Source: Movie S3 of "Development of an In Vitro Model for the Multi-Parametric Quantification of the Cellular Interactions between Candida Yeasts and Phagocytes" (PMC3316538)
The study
The authors set up a cell culture assay, combining microscopy, fluorometry, flow cytometry and viability tests, to follow over time how three Candida species (C. albicans, C. glabrata, C. lusitaniae) interact with J774 mouse macrophages and human neutrophils.

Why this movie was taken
It shows live J774 macrophages infected with C. lusitaniae (wild-type strain CBS 6936) at 1 macrophage to 2 yeasts (1M:2Y on the opening title card). The methods give 2×10^5 phagocytes and 4×10^5 yeast cells in a glass-bottom dish at 37°C, 5% CO2. Single panel, grey-scale image with no fluorescence colour visible; the cells are not labelled in the picture. The methods state one recording every 2 min for 6 to 9 h, with z steps of 2 µm over 14 µm; a figure legend instead mentions a 24-hour incubation, so the exact span is unsure. No clock or scale bar is seen in the supplied frames. The overlaid text is a credit.

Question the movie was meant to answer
How do the macrophages and the yeast cells behave towards each other over time when kept together?

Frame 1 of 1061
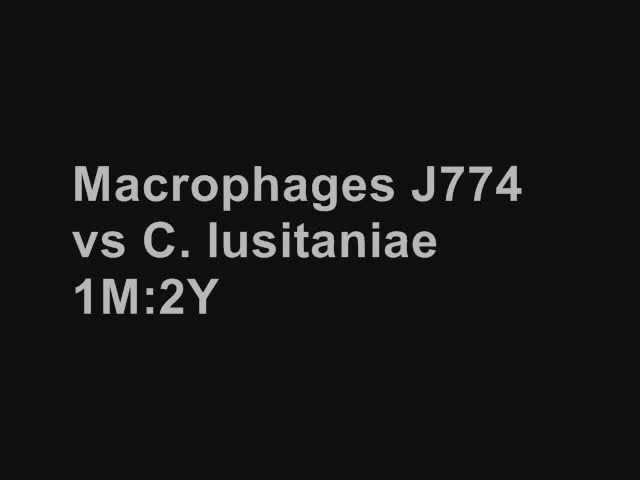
J774 macrophages, a mouse phagocyte line, are here confronted with Candida lusitaniae, a yeast that multiplies by budding, at two yeasts per macrophage. In other work, macrophages recognise fungal wall sugars through receptors such as Dectin-1 (β-glucan) and mannose-binding lectins. Receptor engagement drives actin to push membrane around the yeast and seal it into a phagosome, which then acidifies and fuses with lysosomes. The yeast's counter-strategies are to keep budding, outside or inside the phagosome, to resist killing, and in some Candida species to form filaments that stretch or pierce the host cell. C. lusitaniae can make pseudohyphae, though much less readily than C. albicans makes true hyphae.

The experiment therefore sets two rates against each other: how fast macrophages find and engulf yeasts, and how fast the yeasts that escape or survive capture divide. With so few yeasts per macrophage, the phagocytes probably have spare capacity at first, so lasting fungal growth would point to missed or surviving yeasts.

No cells are visible yet. This frame is only the title card naming the two partners and their ratio, so it cannot tell us whether contact, uptake or budding has begun.

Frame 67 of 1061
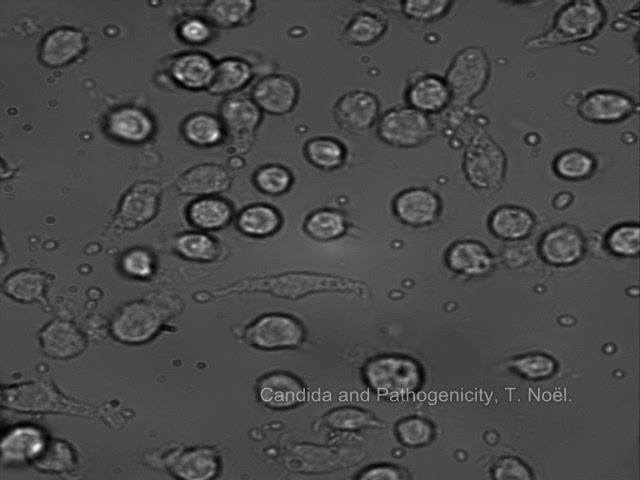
Phagocytosis is probably at an early stage: most *C. lusitaniae* cells still lie free between the macrophages, as small ovals, many of them single. Others are joined in unequal pairs that look like mother and bud, so at least part of the fungal population appears to be in its division cycle. No filaments are visible.

The J774 cells differ in how far they have adhered. Many are round and refractile, probably loosely attached. Others are flattened or drawn out, with thin protrusions that actin polymerisation would build. One spindle-shaped macrophage has a yeast at the tip of its long process, and small groups of yeasts sit against the ruffled margins of others. These contacts are where receptors could bind the fungal wall, but contact alone does not prove capture.

A few macrophages contain rounded inclusions that could be yeast-filled phagosomes or ordinary vacuoles. As the first view of the cells, this sets a baseline and gives no rate of uptake or budding.

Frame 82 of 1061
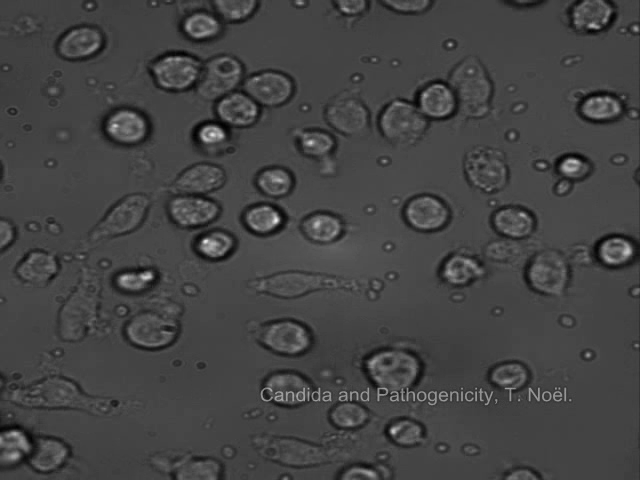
Macrophages now appear to be turning contact into capture. In the upper cluster, one J774 cell that had stretched toward a yeast pulls back and rounds up. The yeast disappears from its tip, and a yeast-sized inclusion then shows inside the cell. The order suggests actin-driven reach, engulfment and retraction, though a vacuole or a yeast lying above or below the cell is not excluded. A neighbour also gains a rounded inclusion.

The yeast group between two elongated macrophages is gone too. The upper macrophage sends a process through that site and withdraws it, while the lower one rounds up, full of small vesicles, so either may have fed there.

Contact does not guarantee uptake: the spindle-shaped macrophage shortens away from the yeast at one tip, apparently leaving it outside, while its other end now touches a yeast pair. Many *C. lusitaniae* remain free as single cells or budding pairs without filaments, so the fungus is still largely uncontained.

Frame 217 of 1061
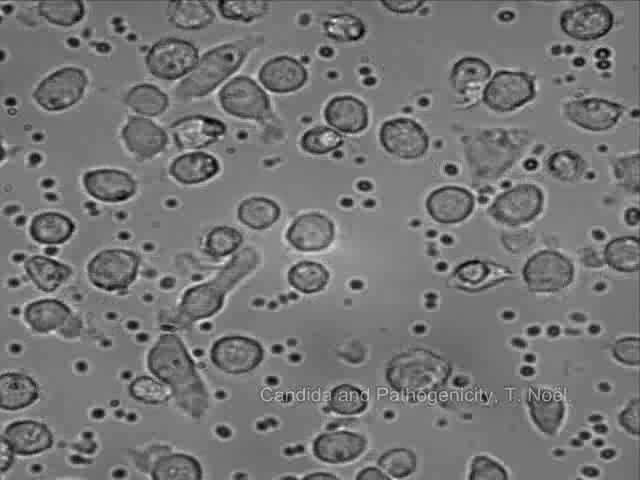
The fungus now appears to be outgrowing capture. Free *C. lusitaniae* cells are more numerous and more often lie in pairs, short rows and compact groups, as expected if daughters stay close after budding. A change in focus early in the interval makes yeasts stand out, so part of the early rise is visibility, but groups keep appearing afterward; settling or drift may add some. The yeasts remain oval, with no filaments.

The macrophages remain motile but do not clear these yeasts. The spindle-shaped J774 cell has rounded up, while a nearby round one stretches into a long, waisted form, consistent with actin-driven protrusion and adhesion at opposite ends. Another spreads broadly with yeasts at its edge. Search is therefore continuing, with capture probably limited by encounter or uptake speed.

In the upper cluster, one macrophage holds a dark body, larger than a single yeast, within a bright, ragged cell. It could be a phagosome, an engulfed dying cell or a degenerating host cell; lysis by yeast is not shown.

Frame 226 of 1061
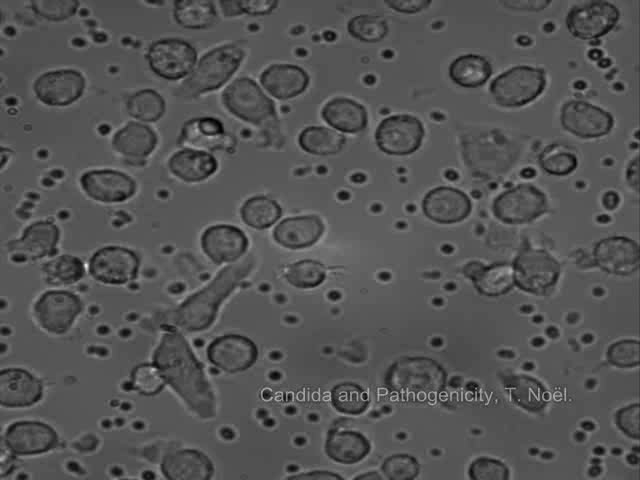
The macrophages are still reshaping while the free fungus persists: *C. lusitaniae* remains scattered among them as oval cells, pairs and short rows, without filaments or clear regional clearance. The interval is too short, and yeasts shift too much, to show a change in fungal number.

Several J774 cells switch between reach and retraction, as expected from actin protrusion and myosin-driven contraction. One lobed macrophage withdraws its lobe and rounds up, while a round neighbour later extends toward a yeast, without visible capture. The waisted cell becomes more evenly elongated. Another shows fine lateral threads, either filopodia or retraction fibres.

In the upper cluster, the dark body now looks smooth and sits at the edge of a pale, ragged cell. This fits degeneration with a blister or displaced vacuole, though an engulfed body is still possible. Elsewhere, a tailed, refractile cell loses its tail, rounds up and meets a ruffling macrophage; that could be chance contact or the start of dying-cell clearance, but no engulfment is visible.

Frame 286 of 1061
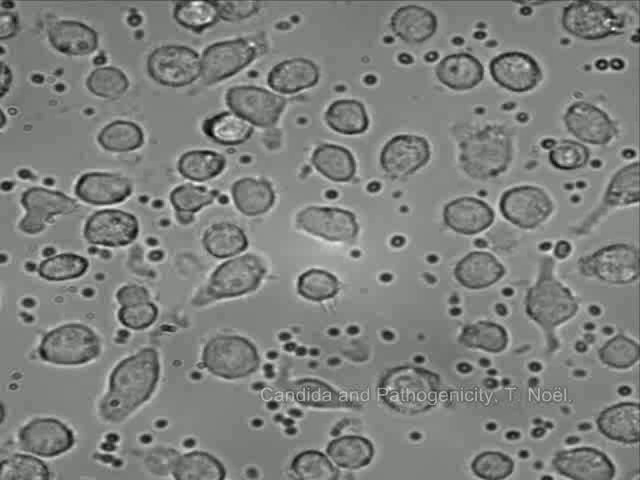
Macrophages keep probing, but this interval gives no firm case of capture. The long macrophage in the lower left first shortens and spreads beside a pale, ragged neighbour, then repolarises and drives a tapered end the opposite way, as actin-driven protrusion at a new front would do. A dark spot then seen inside the tip looks like a swallowed yeast, but the same spot lies at that place before the cell arrives, so it is a speck in the light path. Yeasts gather just beyond the tip and stay outside it.

The refractile cell that met a ruffling macrophage has separated and looks round and smooth, and the ragged upper-cluster cell regained a smooth contour before turning refractile again. Both weaken my readings of dying-cell clearance and degeneration; reversible rounding fits better.

*C. lusitaniae* persists as oval cells, pairs and compact groups without filaments, and its overall number no longer rises. One new cluster, below the centre, could reflect budding or drift. A two-lobed macrophage resembles late division, but it had lobes earlier, so reshaping is equally likely.

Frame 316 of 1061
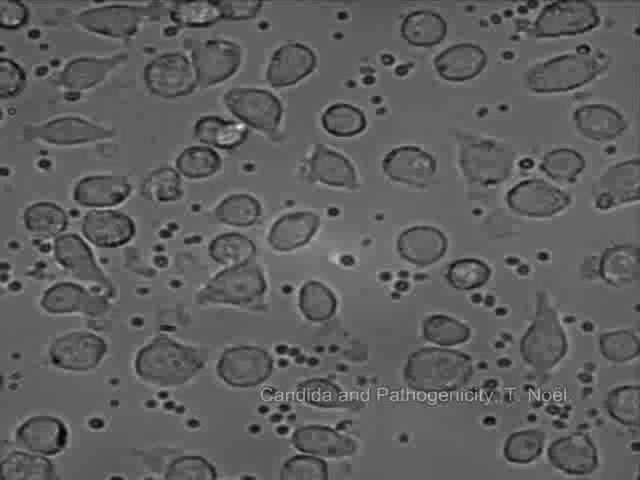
Macrophages are mostly cycling between contraction and polarisation, while *C. lusitaniae* stays in clumps among them. At the left, one oval J774 cell becomes ragged, shrinks to a small refractile ball, then quickly spreads and extends a long process past nearby yeasts. This reversible rounding probably reflects actomyosin contraction and detachment followed by actin-driven re-spreading, and I cannot confirm that it swallowed a yeast. Its branched neighbour rounds up, while several macrophages in the upper left become spindle-shaped or grow tails.

The two-lobed macrophage becomes one continuous body without producing two cells, so reshaping now fits better than division.

Capture remains uncertain. The long macrophage in the lower left pulls its tapered tip back and broadens, and the dark speck that lay over the tip stays behind on bare background, so the cell carries no yeast away. A yeast-sized body now sits at the end of a macrophage at the right edge, perhaps newly taken up.

Oval yeasts form small groups and rows near the centre and top, but their overall number stays level. Grouping here could come from budding balanced by losses, or simply from drift; filaments are still absent.

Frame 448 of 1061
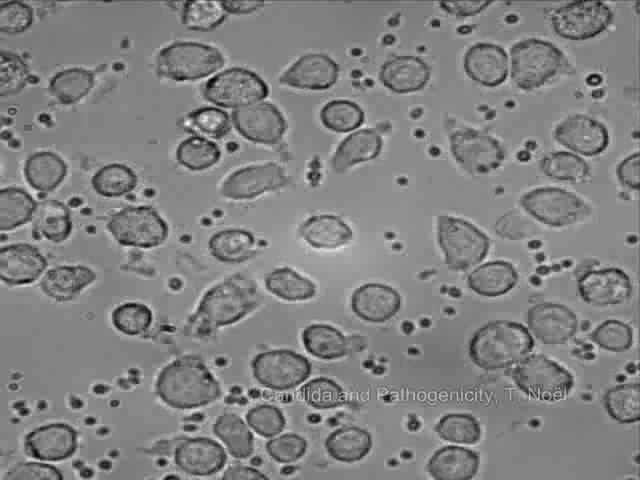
Macrophage removal of yeasts now keeps pace with budding or slightly exceeds it, which weakens my reading that the fungus was outgrowing capture. Free *C. lusitaniae* falls by roughly a tenth. The compact groups near the lower centre and lower right have largely gone from sites where macrophages moved in, while yeast rows and clumps occupy other gaps, especially right of centre. Uptake, displacement or cover by a macrophage could each explain the losses, and I see no engulfment directly. The yeasts stay oval, without filaments.

The macrophage population is itself growing. Near the lower edge, one J774 cell rounds up, elongates, then splits into two smaller cells that bleb vigorously for a few images, become round and smooth, and sit side by side. This sequence fits mitosis and cytokinesis, with the blebbing expected of cortical contraction as daughters separate. A phagocyte can therefore still divide amid the yeasts, adding to host numbers.

A ragged, blebbed macrophage right of centre becomes smooth again, so such changes can be reversible. The upper-cluster cell remains bright and irregular with a rounded inclusion, so recovery there is not yet shown.

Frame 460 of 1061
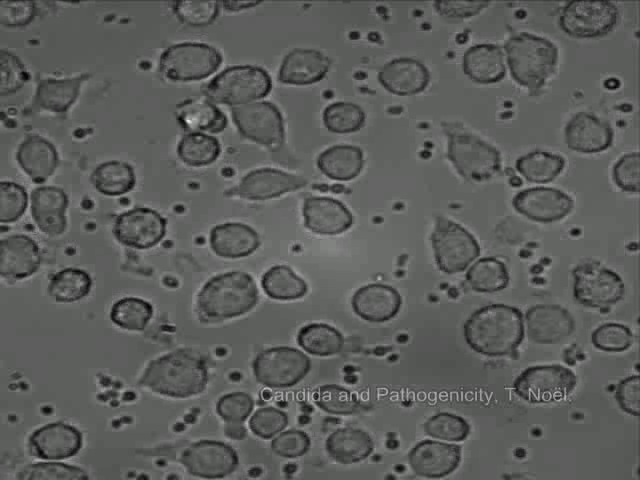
Several macrophages are now reaching the yeasts, but contact is again slow to become capture. The elongated J774 cell below the upper cluster spreads a broad, then branched front, which narrows to a point against a short row of *C. lusitaniae*. Actin-driven probing followed by polarisation would explain this sequence. Two neighbours also border the row, one after retracting its tail, yet the yeasts still look outside. At the left, a rounded macrophage becomes teardrop-shaped with a yeast held at its tip, which fits adhesion or the start of a phagocytic cup.

A macrophage left of centre pulls in its ragged end and becomes a smoother oval. Dark, rounded inclusions inside it could be yeast-containing phagosomes or vacuoles.

The upper-cluster cell changes from ragged to smooth and back to ragged while staying bright, so it is still remodelling, perhaps by blebbing. A dead cell would not be expected to regain a smooth contour, so it is probably alive.

Free yeasts show no clear change in number and no filaments.

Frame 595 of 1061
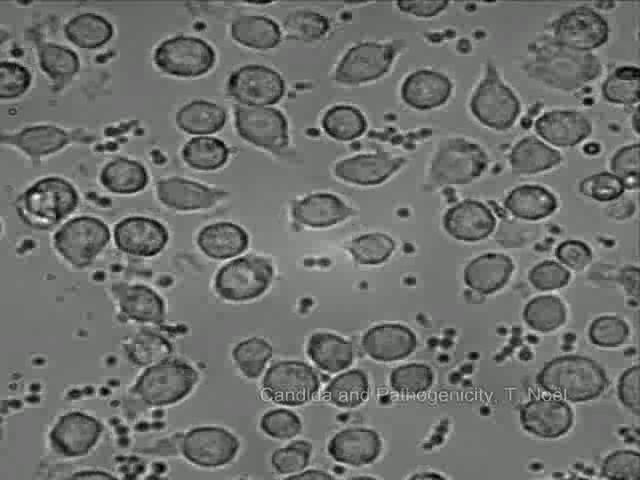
*C. lusitaniae* is now multiplying in place faster than nearby macrophages remove it, so my reading of balance no longer holds. At the left, a pair of yeasts becomes a small group, is joined by a second one, and ends as a compact colony of about nine oval cells. This stepwise gain fits repeated budding, with some drift. Colonies right of centre and lower right also enlarge, still without filaments. A spindle-shaped J774 cell points a process at the left colony but does not visibly engulf any of it.

Below the left colony, a lobed J774 cell turns granular and shrinks into a small, very refractile body. A neighbour then overlaps it, and the two change places against each other from image to image. Its outline stays distinct wherever it lies, so one cell sliding over another fits better than engulfment. The shrinkage could be dying, but a similar refractile ball re-spread earlier, so reversible actomyosin contraction is at least as likely.

The bright upper-cluster cell regains a smooth, oval outline, turns refractile once more, and ends smooth, which makes degeneration there unlikely.

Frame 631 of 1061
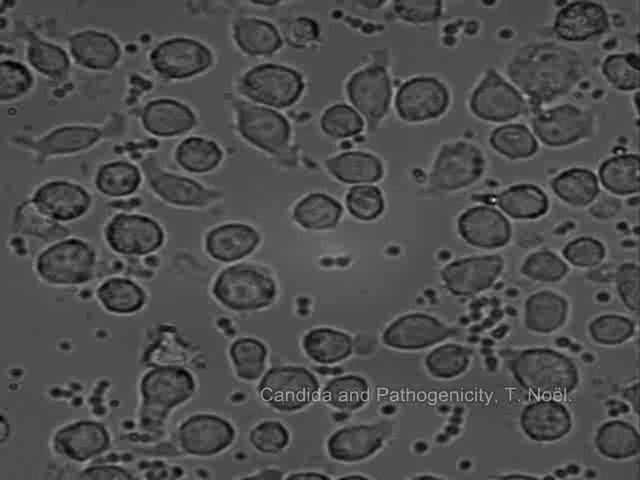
Macrophages converge on yeasts, yet uptake and escape are hard to tell apart. Just above the centre, a row of about eight *C. lusitaniae* largely disappears as two J774 cells reach it, one extending down and the other sending up a pointed front. Both then shorten, and the site stays mostly empty after they withdraw. Actin-driven uptake is possible, but most of the row goes in a single recording step and neither cell shows new yeast-sized inclusions. In J774 cells, engulfing one *C. albicans* takes 6.7 min on average (PMC3305454), about three images at the stated 2 min. Displacement, or cover by the cell bodies, is therefore at least as likely.

In contrast, the two colonies right of the lower centre draw together into one large cluster, probably by drift plus budding. A macrophage tapers onto its edge, but the cluster persists. The left colony also survives beside its spindle-shaped neighbour, and filaments remain absent.

In the lower left, a refractile macrophage changes from round to angular, touching a neighbour that does not engulf it. Contraction while still tethered to its old footprint would give this shape, so death is not shown. The earlier refractile body at the left now lies outside its neighbour as a pale, flattened cell, as overlap predicts.

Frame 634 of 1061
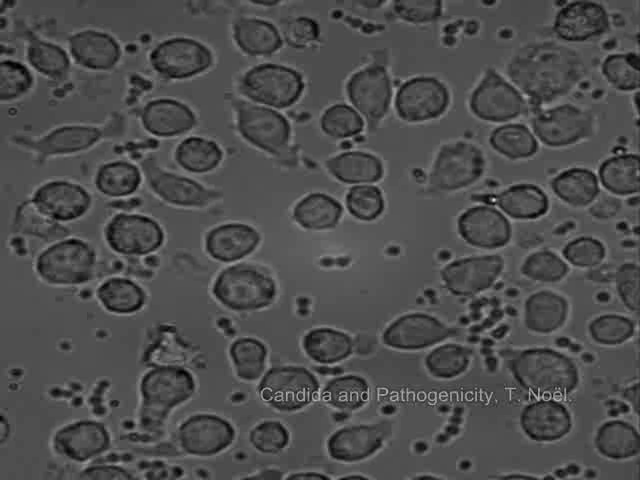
Neither partner visibly changed over these three frames. The macrophage tapering onto the large *C. lusitaniae* cluster has neither advanced nor drawn a yeast in. The yeasts show no new bud or separation, and the angular, refractile macrophage in the lower left keeps its shape beside its neighbour.

Budding and engulfment are probably too slow to register in so short a step. Even the macrophage edges, usually restless from actin turnover, hold still, so these frames probably repeat a single recorded time point, and the stillness should not be read as arrested motility. The balance between macrophage contact and surviving colonies therefore stands as before.

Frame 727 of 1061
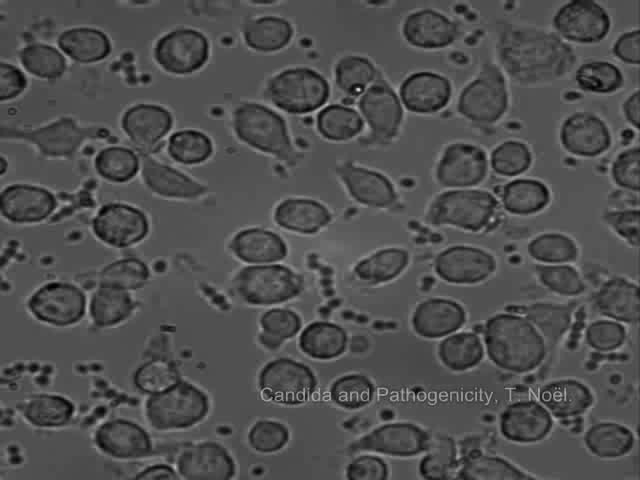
Macrophages break up even a large colony, but the yeasts are mostly moved rather than visibly eaten. The cluster right of the lower centre opens into short rows as several J774 cells press in. Within a few images, a similar crowd of *C. lusitaniae* lies around the upper macrophages and beside the largest one. Later the macrophages occupy the gap itself; uptake of some yeasts is possible, but displacement and cover explain the early loss.

In the open centre, by contrast, an isolated pair gives way to a growing, bent chain and then two rows, as expected from repeated budding with some drift. Lower-left groups also lengthen. All remain oval, without filaments. Distance from a phagocyte probably helps survival, but contact alone does not end it.

In the lower left, the angular macrophage keeps changing state: it rounds up, flattens and turns pale, regains a smooth oval outline, then becomes refractile and round again. A corpse would not do this repeatedly, so the cell is probably alive and cycling between spreading and contraction. Its neighbour withdraws its tail and moves against it without enclosing it. At the left, the other pale cell likewise switches between refractile and flattened forms.

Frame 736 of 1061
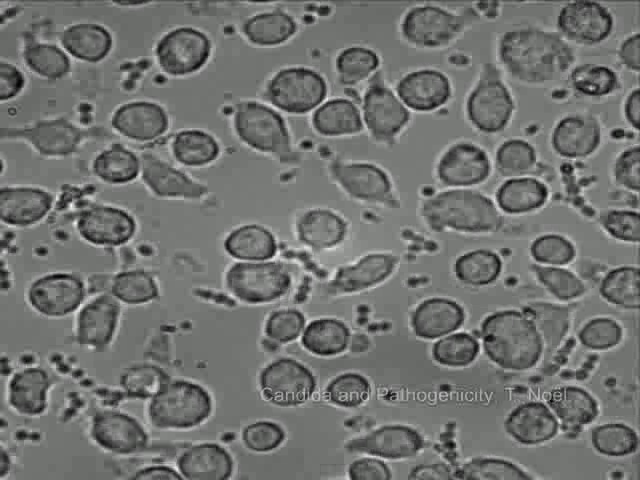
*C. lusitaniae* colonies persist even where macrophages reach them, so contact with a phagocyte does not guarantee clearance. In the centre, a J774 cell lengthens and drives a thin front, probably by actin polymerisation, toward the bent yeast chain. The chain shifts but remains outside. At the far left, another macrophage rounds up, then becomes bean-shaped with its hollow facing nearby yeasts; this could be the start of a phagocytic cup or simple contraction, and the yeasts stay free.

Near the lower edge, a yeast group becomes distinct where a pale, ragged cell had been. Another chain appears quickly near the right side. Both arise too fast for budding alone, so uncovering, drift or a brightness and focus change is likelier; release from a macrophage is possible but not shown.

Two refractile macrophages behave like living cells. At the left, the one that had lain pale and flattened over a neighbour regains a smooth outline and spreads a thin front, so its long rounded phase was reversible. In the lower left, the other turns pale and uneven, then more refractile, while staying largely outside its neighbour's outline, with no sign of being engulfed.

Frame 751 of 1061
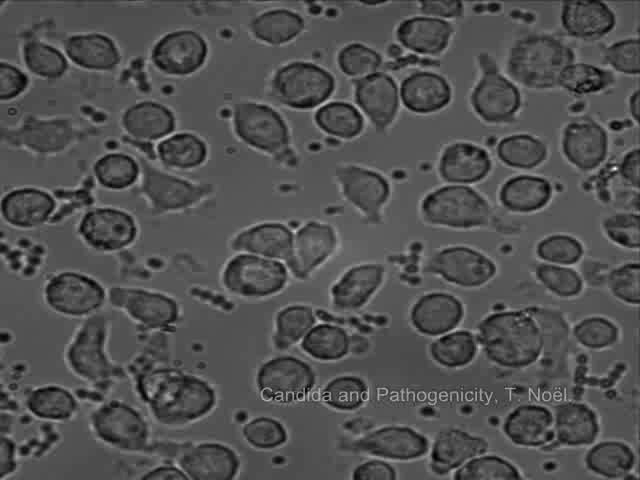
Macrophages now close over two yeast groups, but uptake is not shown. In the centre, the bent *C. lusitaniae* chain first becomes a short row between two J774 cells, with its end still protruding, then disappears from view in one recording step as three macrophages meet there. No yeast-sized inclusions appear in them. Actin-driven protrusion explains the closing of the gap, while the chain is probably hidden beneath the cells or squeezed aside. Near the lower edge, a macrophage likewise comes to occupy the site of the recently exposed yeast group, with the same ambiguity.

In the lower left, the large macrophage goes from touching its refractile neighbour to overlapping it, and the bright, uneven cell ends largely within its outline. Efferocytosis would look like this, but the bright cell has changed shape repeatedly, so overlap of two living cells fits better. Nearby, the macrophage that had just regained its smooth outline elongates, and another J774 cell extends toward yeasts whose row breaks up.

The fungus is not contained: a compact colony at the far left and a row beside the upper macrophage cluster appear too quickly for budding alone, so drift is likelier. No filaments form.

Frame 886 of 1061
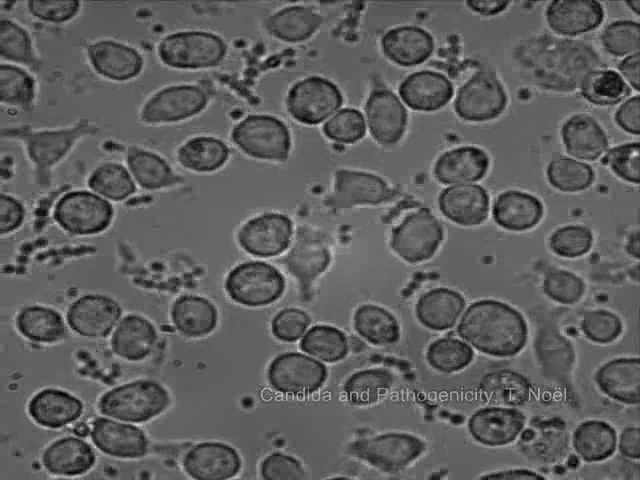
Yeast multiplication is shown unusually clearly here: in the lower left, a row of four *C. lusitaniae* cells can be followed as it holds steady, then lengthens stepwise into a colony of about a dozen. Because it grows step by step, repeated budding is the best explanation, about 1.6 doublings in some 32 recorded images, with drift a smaller contributor. Nearby macrophages round up and cluster but do not clear it. Rows at the far left and a branched colony in the upper left also expand, still without filaments.

The refractile macrophage in the lower left proves to be alive. It emerges from its neighbour's outline, turns granular and pale, then within one recording step becomes a smooth oval, grows a short tail and crawls away. My readings of death and efferocytosis for this cell were therefore wrong; prolonged blebbing with recovery fits.

Real failure is likelier elsewhere. Toward the lower right, a round macrophage abruptly turns pale and vesiculated and fades to a ghost, suggesting loss of membrane integrity. Yeast-sized bodies line its upper edge in the same step, so release is possible, but drift is not excluded and fungal killing remains unproven. One in the upper right condenses into a dark body with a bright inclusion.

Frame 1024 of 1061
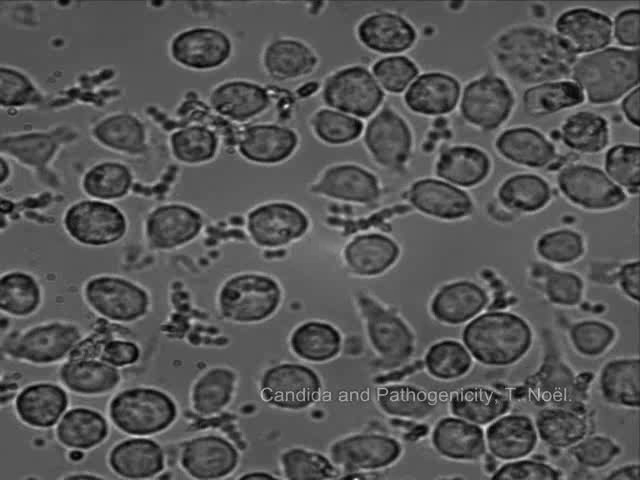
*C. lusitaniae* is now growing in most gaps between macrophages, so fungal multiplication has outlasted local capture. Branched clumps and rows occupy the upper left, centre and right, as expected when daughters stay attached after budding. Most yeasts remain oval, and true filaments are absent. Drift also matters: in the lower left, two colonies merge, then regroup as a compact cluster, while another moves down beside a macrophage.

Beside the merging colonies, one J774 cell turns granular, then quickly becomes a small dark body attached to a foamy mass. It stays that way, suggesting death with condensation and blebbing. Yeasts touch it, but none is seen bursting out, so fungal killing, nutrient stress and spontaneous death all remain possible. Its neighbours border it without clear engulfment.

The condensed upper-right macrophage appears to broaden again while keeping bright inclusions, which weakens my reading that it was failing. Another, left of centre, develops prominent rounded inclusions that could be phagosomes or vacuoles.

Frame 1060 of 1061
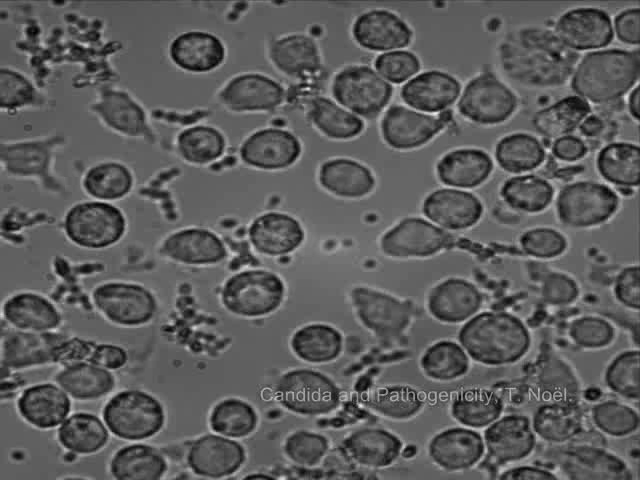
The encounter ends with neither side winning outright: *C. lusitaniae* persists in branched, budding colonies while macrophages still pursue some of them. The upper-left clump abruptly becomes a colony of dozens as yeasts around three nearby macrophages leave. Drift and merging are therefore likelier than budding over so few frames.

In the centre, a yeast row moves away from its macrophage and reshapes. The macrophage shifts after it, then tapers onto one end. This fits actin-driven polarisation toward the yeasts, perhaps guided by contact or fungal cues, but the row stays outside.

In the lower left, the dead cell's foamy mass briefly overlaps a neighbour, then separates again, so there is no sign of efferocytosis. A branched yeast group emerges above the remains and moves between two macrophages, more likely displaced than released from inside.

In the upper right, a vacuolated macrophage gives way to small round bodies beside the condensed cell, possibly fragmentation. No true filaments or yeasts bursting from a host cell are visible, so survival by growing outside phagocytes is the best-supported outcome.

